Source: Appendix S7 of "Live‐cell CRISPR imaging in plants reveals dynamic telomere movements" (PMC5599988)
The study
The authors transiently express catalytically inactive Cas9 fused to fluorescent proteins, with a guide RNA against the telomere repeat, in Nicotiana benthamiana leaf cells, to label telomeres in living interphase nuclei.

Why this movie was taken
It is a computed 3D rendering, not raw fluorescence. Live nuclei were recorded as confocal z-stacks every 1 min for 30 min. The translucent purple surface is the segmented nuclear boundary; numbered orange spheres are the mass centres of telomere signals (one signal may be a cluster). To remove whole-nucleus shifts and rotations, later time points were rigidly registered to the first one. The thin white lines are not explained; they probably relate to measuring telomere position relative to the envelope. One panel, no clock; the time per movie frame and the scale bar length are not stated. The movie is identified from file order and caption; the related Appendix S5 (3D telomere localization) may look similar.

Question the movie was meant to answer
After whole-nucleus motion is removed, how do telomere positions inside the nucleus behave over time?

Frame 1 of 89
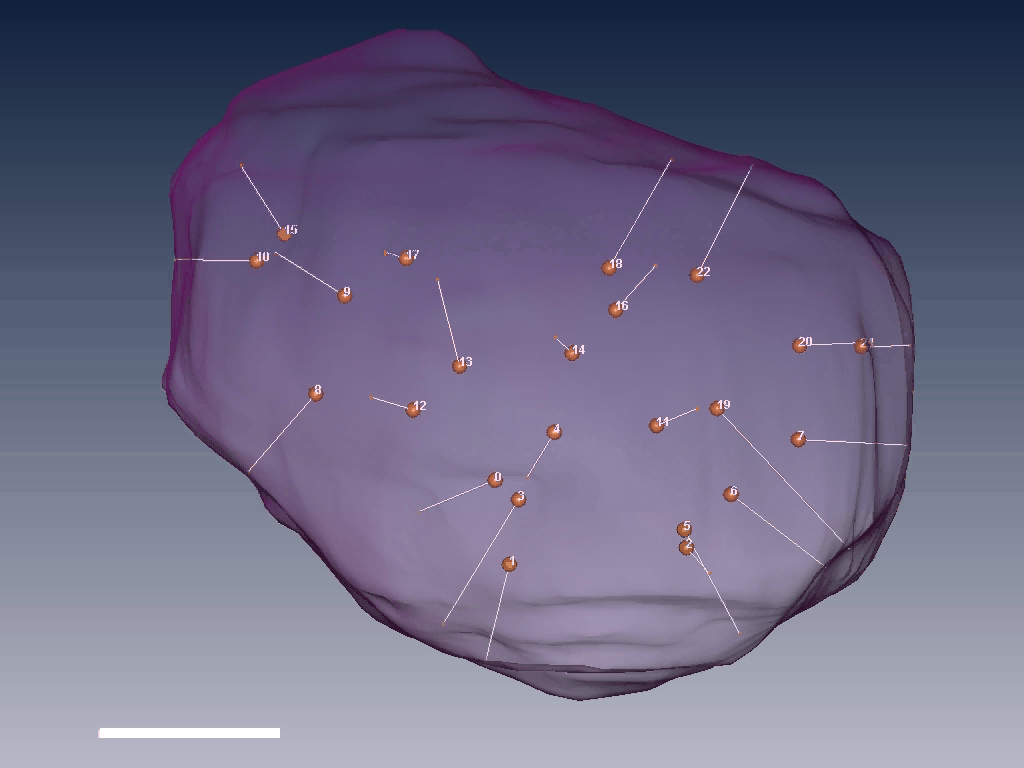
This is one interphase nucleus of a *Nicotiana benthamiana* leaf cell, with chromosome ends marked by dCas9 that a guide RNA holds on the telomere repeat without cutting it. Telomeres cap linear chromosomes, and because each is the end of a long chromatin fibre, its movement is limited by the polymer behind it and by any contacts with the envelope, nucleolus or other chromatin. Within such limits, chromatin in living nuclei generally jiggles, driven by thermal and ATP-dependent forces. Plant nuclei also drift and turn as actomyosin pulls on them. Registration removes that shared motion; a follow-up study describes fitting the three-dimensional telomere positions themselves (PMC7468473), which would leave only how telomeres move relative to one another.

At the start, 23 telomere signals are spread through an irregular, flattened-looking nucleus. They are not gathered at one pole, so there is no obvious Rabl arrangement, nor do they form one cluster. This species has 38 chromosomes (PMC10505560), hence at least 76 ends, so many signals probably represent several telomeres together, though weak ones may have been missed. Signals 2 and 5 look close, but may differ in depth. The lines probably run to the nearest envelope; if so, about half the telomeres lie at least a tenth of the nucleus's length from it. Earlier work on this system nevertheless reported telomeres as peripheral (PMC7468473), so true depth needs three-dimensional distances. Mobility cannot yet be judged.

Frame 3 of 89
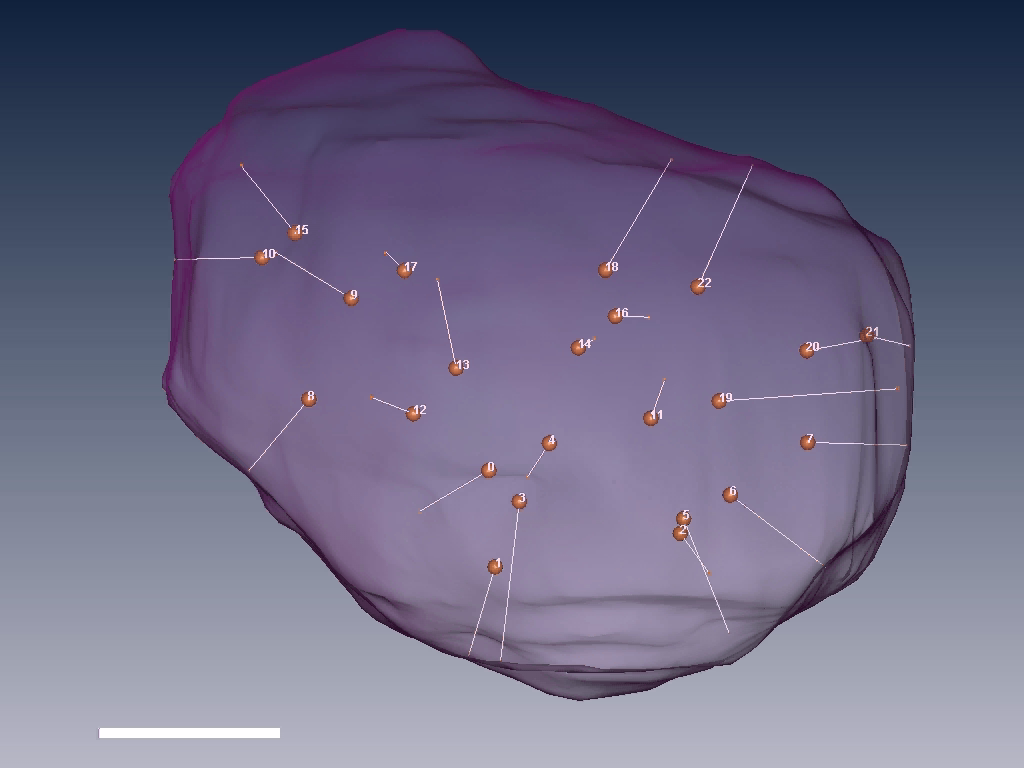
The telomeres jiggle locally within a stable overall arrangement. In what is probably a single one-minute step, many of the 23 signals shift by up to roughly 2% of the nucleus's length in projection, while 6, 3 and 12 barely move. Directions are mixed: 15 moves inward, 22 and 17 move away from the nearby envelope edge, and neighbours 20 and 21 shift opposite ways across the nucleus without changing their separation. A leftover nuclear drift or rotation would carry them together, so chromatin is probably fluctuating locally, although localization error could account for the smallest shifts.

Signals 2 and 5 move in much the same direction and stay close, so they may share a chromatin neighbourhood or be linked, but one step cannot show that.

The line from 19 swings to another part of the envelope although 19 hardly moves, as expected if it is nearly equidistant from two surfaces; this supports the nearest-envelope reading. The unchanged surface is probably the first time point's reference, so it says nothing about envelope movement.

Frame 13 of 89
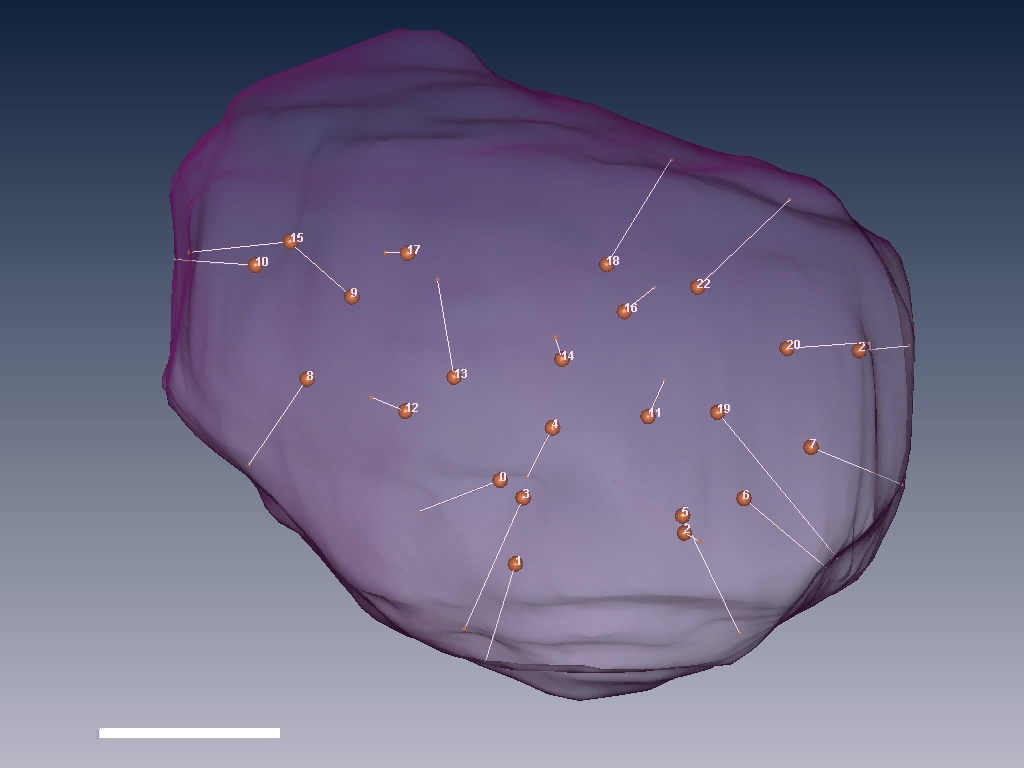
The telomeres keep jiggling near their starting places, as tethered chromatin ends would, although three one-minute steps are too few to rule out slow free diffusion. No signal ends more than roughly 3% of the nucleus's length away from where the interval began, little beyond the earlier single-step shifts. All 23 signals persist, and none visibly joins or splits.

Paths differ: 1 jumps, steps about halfway back and moves out again, while 8 creeps away from its nearest envelope. Signals 2 and 5 draw apart to nearly twice their separation, then close again. This argues against a rigid link, but fits neighbours on flexible chromatin or in a shared compartment.

Late in the interval, 20 and 21 shift inward together while 6 moves outward. Adjacent telomeres may ride in one chromatin domain, as locally correlated motion is known from other nuclei. Slight nuclear deformation could also contribute, since rigid registration cannot correct shape change.

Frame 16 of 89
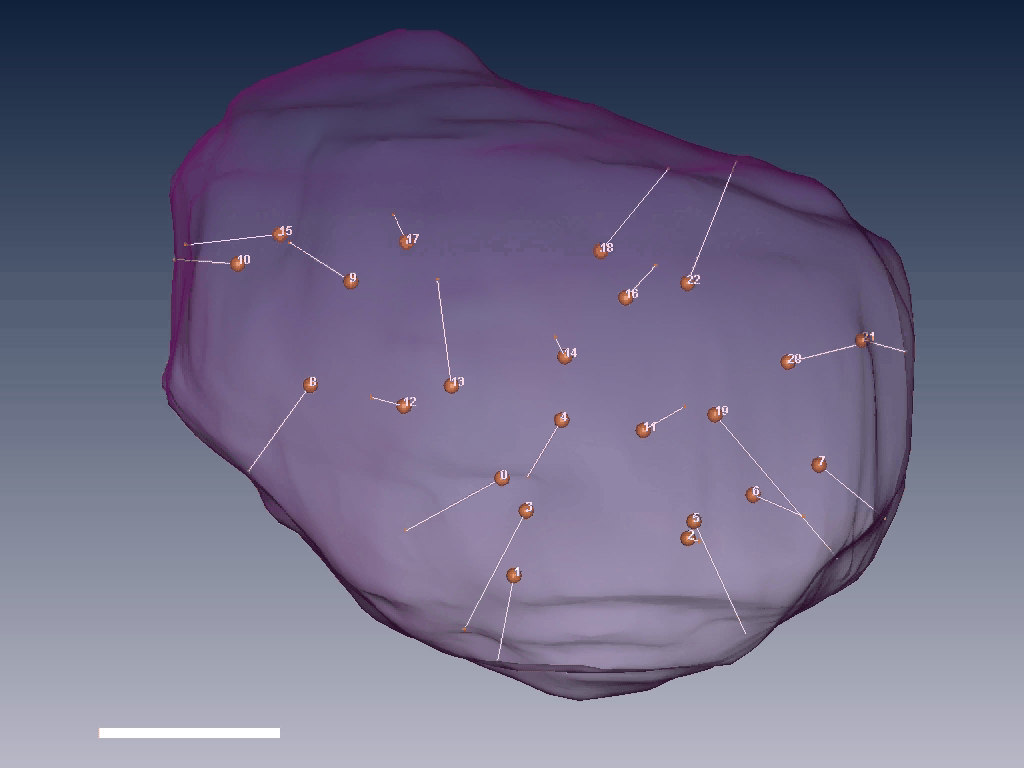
The telomeres make a partly coordinated outward shift, so more than independent jiggling is acting here. In probably one one-minute step, 9, 15, 16, 17 and 18 move toward one long side of the nucleus, while 1, 3, 7, 8, 11 and 13 move toward the other. Signal 10 heads for the near end, while the more central 0, 12, 14 and 19 stay nearly still. Together this stretches the telomere set by about 6 to 7% between the two flanks. A uniform drift would not spread them this way. The nucleus may have briefly flattened or deformed, carrying chromatin along.

Local motion adds to it: 20 and 21 now move in opposite directions, weakening the idea that they share one chromatin domain, and the gap between 0 and 3 widens by about two fifths, whereas 2 and 5 stay close.

The largest steps remain below about 3% of the nucleus's length and all 23 signals persist, so the chromatin still appears confined. The fixed reference surface cannot confirm a shape change.

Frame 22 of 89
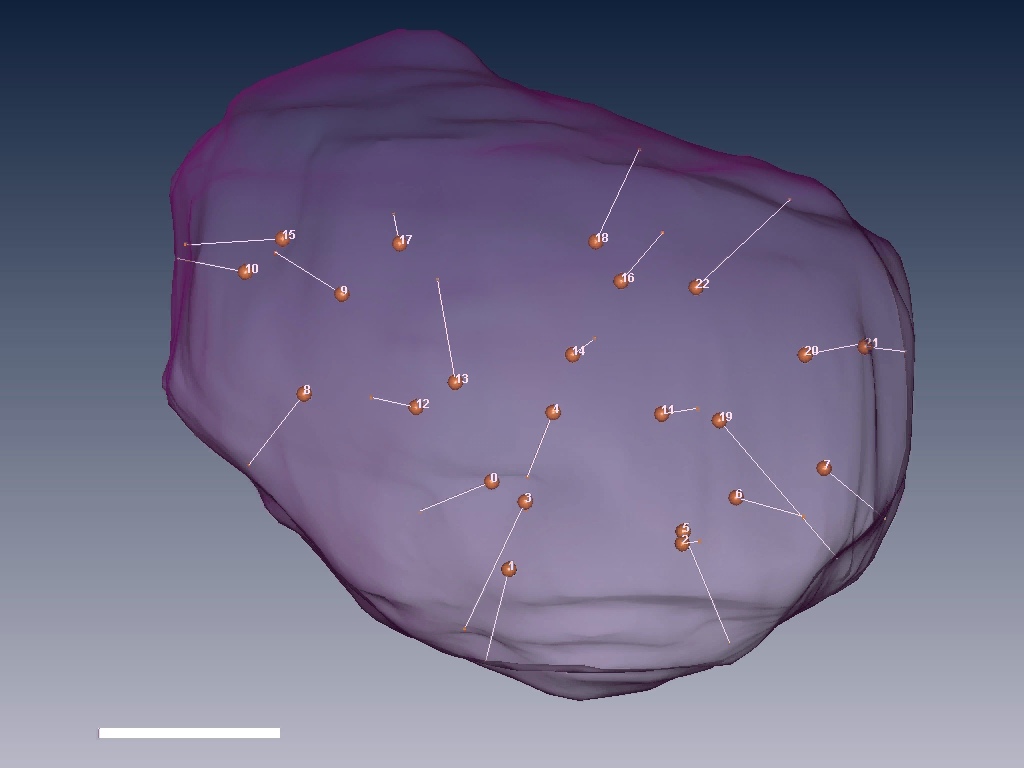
The shared outward shift carries on slightly in the first of probably two one-minute steps and is only partly undone in the second, so most of it remains. In the first step 15, 16 and 18 go farther toward their long side and 6 and 7 toward the other. In the second, 1 turns back inward, 15 returns and 6 retreats, while 3 and 9 have also come back from their outward excursions; about 70% of the earlier pattern is left. Signal 16 keeps moving outward, but 18 stops. This staggered behaviour does not look like one elastic rebound of the whole nucleus; local forces or uneven deformation probably contribute.

Neighbours also move independently. Signals 20 and 21 first approach to roughly 60% of their projected separation, then 21 backs away. Signals 2 and 5 spread apart before nearly overlapping, as expected for separate telomeres on flexible chromatin. Their overlap is not evidence of fusion, because they remain separately numbered and may differ in depth.

The largest single steps, by 5 and 11, are about 3% of the nucleus's length. All 23 signals remain within their neighbourhoods, which fits confined motion.

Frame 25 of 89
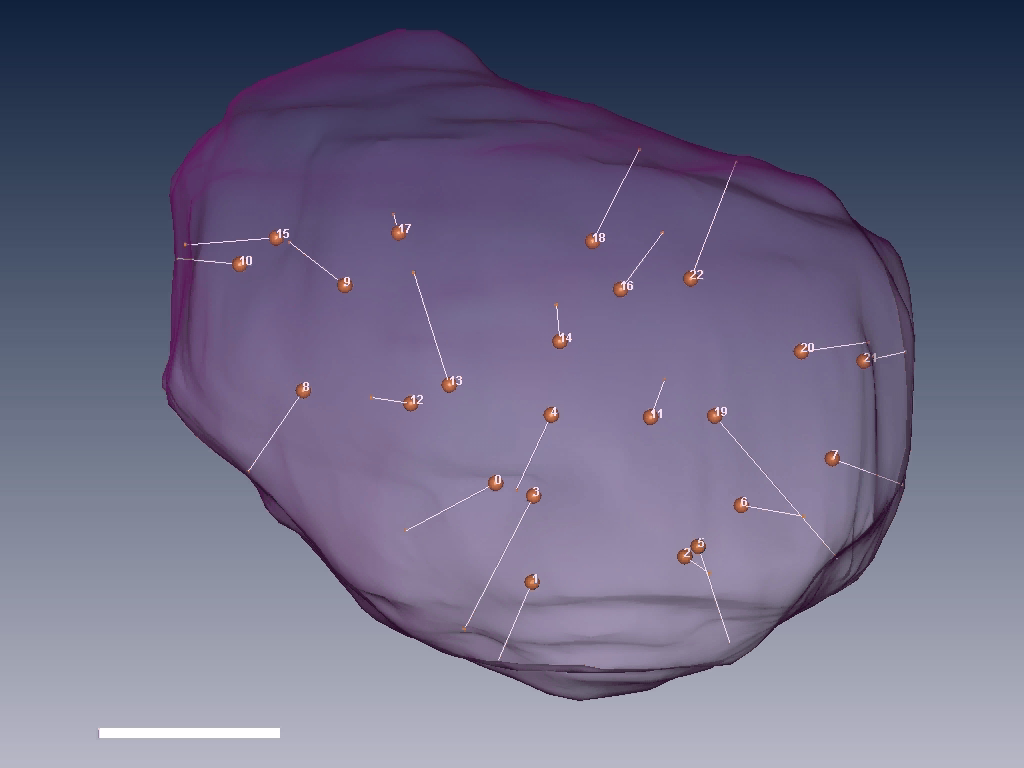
The telomeres spread outward a second time in what looks like a single one-minute step, so shared strain returns on top of local jiggling. Signals 9, 10, 14, 17 and 22 move toward one long side while 1, 2, 5 and 6 move toward the other, stretching the set by about 5%. It is uneven, since 3, 7 and 16 go against it.

Signal 1 makes the largest step so far, just over 3% of the nucleus's length, while nearby 0 hardly moves and 3 shifts the other way across the nucleus's short axis. That widens the 1–3 gap by about a quarter, so some force on 1, or the slack in its chromatin, is probably local.

Signal 16 turns back inward and 18 hardly moves, so their earlier outward run looks more like a fluctuation than directed transport. Signals 2 and 5 separate slightly but both move toward the nearby long side. The central 14, quiet during the first outward shift, now takes one of the larger steps, so a central position does not itself hold a telomere still.

Signals 0 and 4 barely shift in projection, yet their presumed nearest-envelope points move and their lines lengthen. They have probably moved in depth, which would make these projected steps underestimates.

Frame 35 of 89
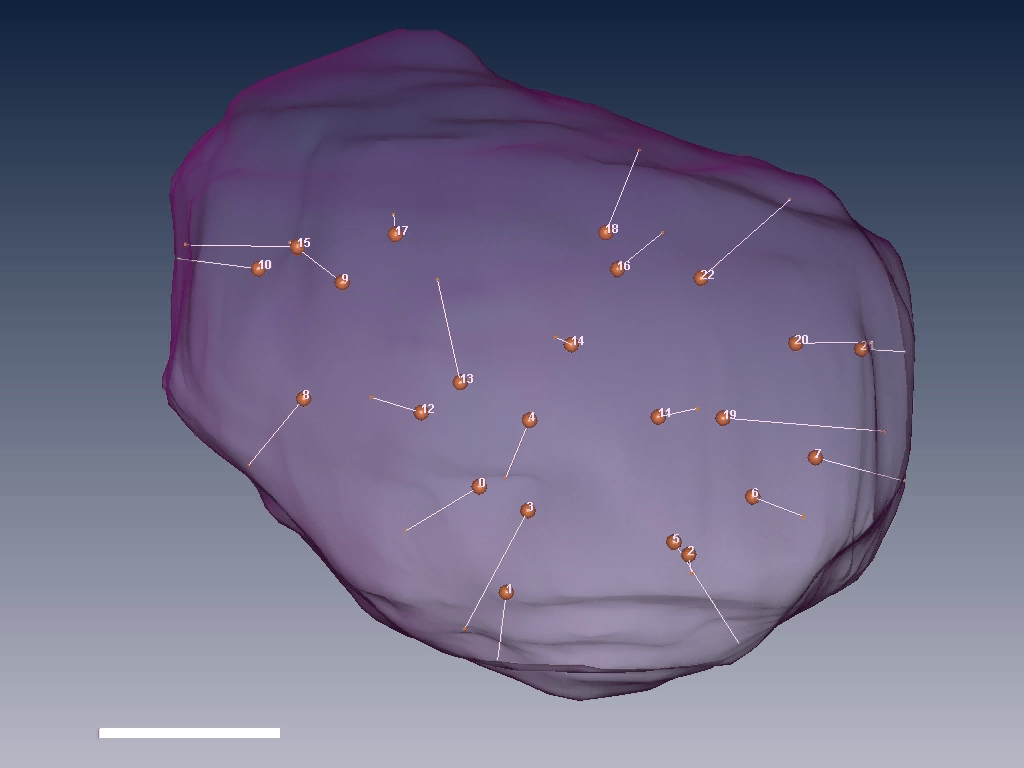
The chromatin draws in across the nucleus, widens again, then shears, over probably three one-minute steps. In the first, 1, 2, 5 and 6 come back from one long side while 18, 20 and 22 come back from the other, undoing much of the last spread. In the second, 1, 3, 16, 18 and 20 reverse outward. Signals 16 and 20 therefore look like irregular walkers rather than directed ones.

In the last step, 0, 1, 4 and 5 shift along the nucleus while 10, 15, 18 and 22, on the opposite side, shift the other way. A leftover in-plane rotation would do this too, but it would carry 7, 20 and 8 opposite to the way they actually move. The set is instead stretched by about 10% along one diagonal and shortened by about 5% along the other, so a shape change of the nucleus, or strain within its chromatin, fits better. It is uneven, since 2, 9 and 17 barely move.

Signal 1 steps about 3.6% of the nucleus's length, the largest step yet. Signals 2 and 5 trade sides repeatedly but stay close, probably as separate telomeres in one neighbourhood, unless tracking swapped their labels. All 23 signals persist and remain confined.

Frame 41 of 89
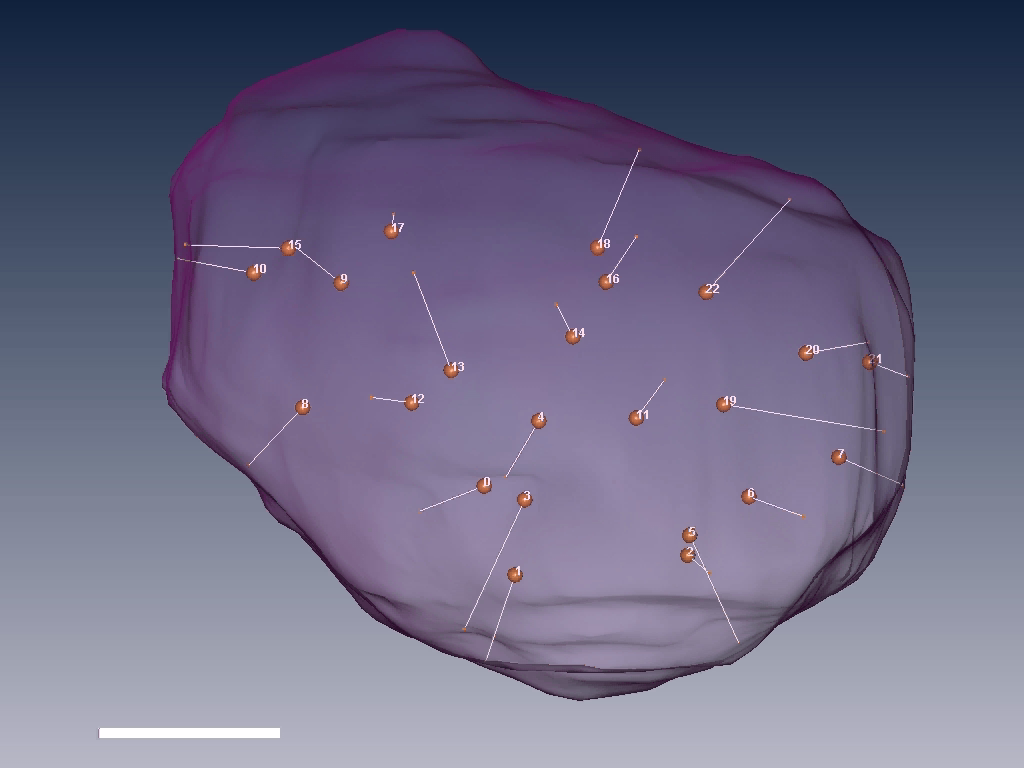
The chromatin gives back nearly half of its last shear over probably two one-minute steps, but unevenly, drawing in at one place and stretching at another. Signals 4, 5, 15, 16 and 18 reverse. Signals 16, 18 and 22 move inward from the long side they earlier approached, while 14 and 19 move to meet them, closing the projected 14–16 and 19–22 gaps by about a fifth to a quarter. Meanwhile 11 moves away from 19, mostly in the first step, and 7 moves toward the nuclear end, mostly in the second, so 19 separates from both. Opposed motion among such close neighbours is hard to explain by whole-nucleus movement; local forces or elastic but uneven nuclear deformation fit better, though differences in depth are hidden.

Signal 1 comes back inward, as wandering, tethered telomeres would. Signals 20 and 21 shift sideways together this time, so any coupling is intermittent. Signal 5 swings past a nearly stationary 2, making a rigid link unlikely. Net shifts stay near 3% of the nucleus's length or less, and all 23 signals remain confined.

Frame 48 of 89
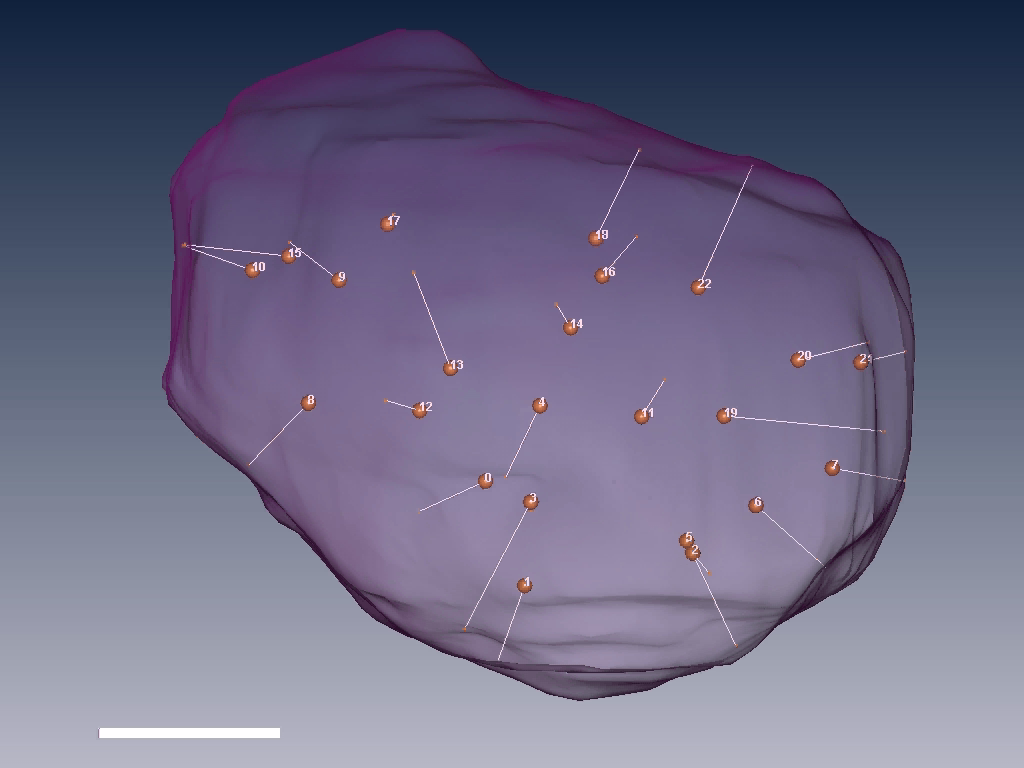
The telomeres keep wandering within their neighbourhoods over probably two one-minute steps, and the earlier local strain partly relaxes. Signals 16 and 18 reverse toward their nearby long side and 19 moves away from 22, reopening that projected gap by about 15%; the 14–16 gap opens in the first step but closes again in the second. This patchy recovery fits flexible chromatin under changing local forces better than a whole-nucleus rebound.

In the last step, 14, 17 and 18 shift toward one long side while 1, 5 and 7 shift toward the other, resembling a weaker version of the earlier spreading. Signals 8 and 15 instead move inward, so simple expansion of the nucleus does not account for it.

Some excursions reverse: 13 nearly regains its position and 9 returns most of the way, as tethering predicts, whereas 12 keeps its new position. Signals 2 and 5 separate, then close again. Signals 20 and 21 both shift inward, but 20 does so more in the first step, weakening the case for one rigid domain. All 23 signals persist, with steps within the earlier range.

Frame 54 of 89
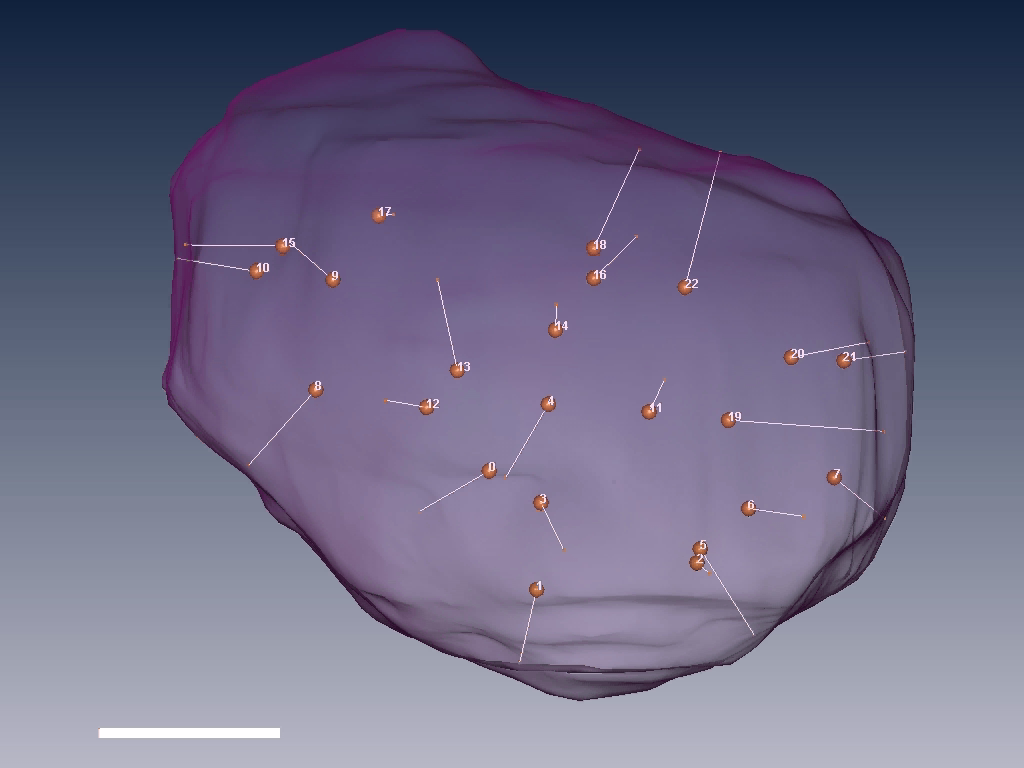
The telomeres make another distributed shift over probably two one-minute steps, and it looks more like strain than turning. Signals 14, 16, 21 and 22, toward one long side of the nucleus, shift toward the end where 10 lies, while 1, 3, 4 and 5 shift the opposite way. In-plane rotation would then carry 8 and 7, near the two ends, opposite to the way they actually go. A slight change in nuclear shape or internal chromatin strain fits better, though 6 goes against the pattern and it builds unevenly: 14 moves mainly in the first step, 17 and 4 in the second.

Local fluctuation continues underneath. Signal 11 moves away and largely returns, 7 dips inward before going outward, and 18 reverses inward again. Signals 20 and 21 draw closer because 21 moves farther, while 2 and 5 nearly overlap and then separate. The line from 19 swings away and back with little movement of 19, again supporting near-equidistance from two surfaces.

All 23 signals persist, with net shifts below about 2.5% of the nucleus's length, so motion remains confined.

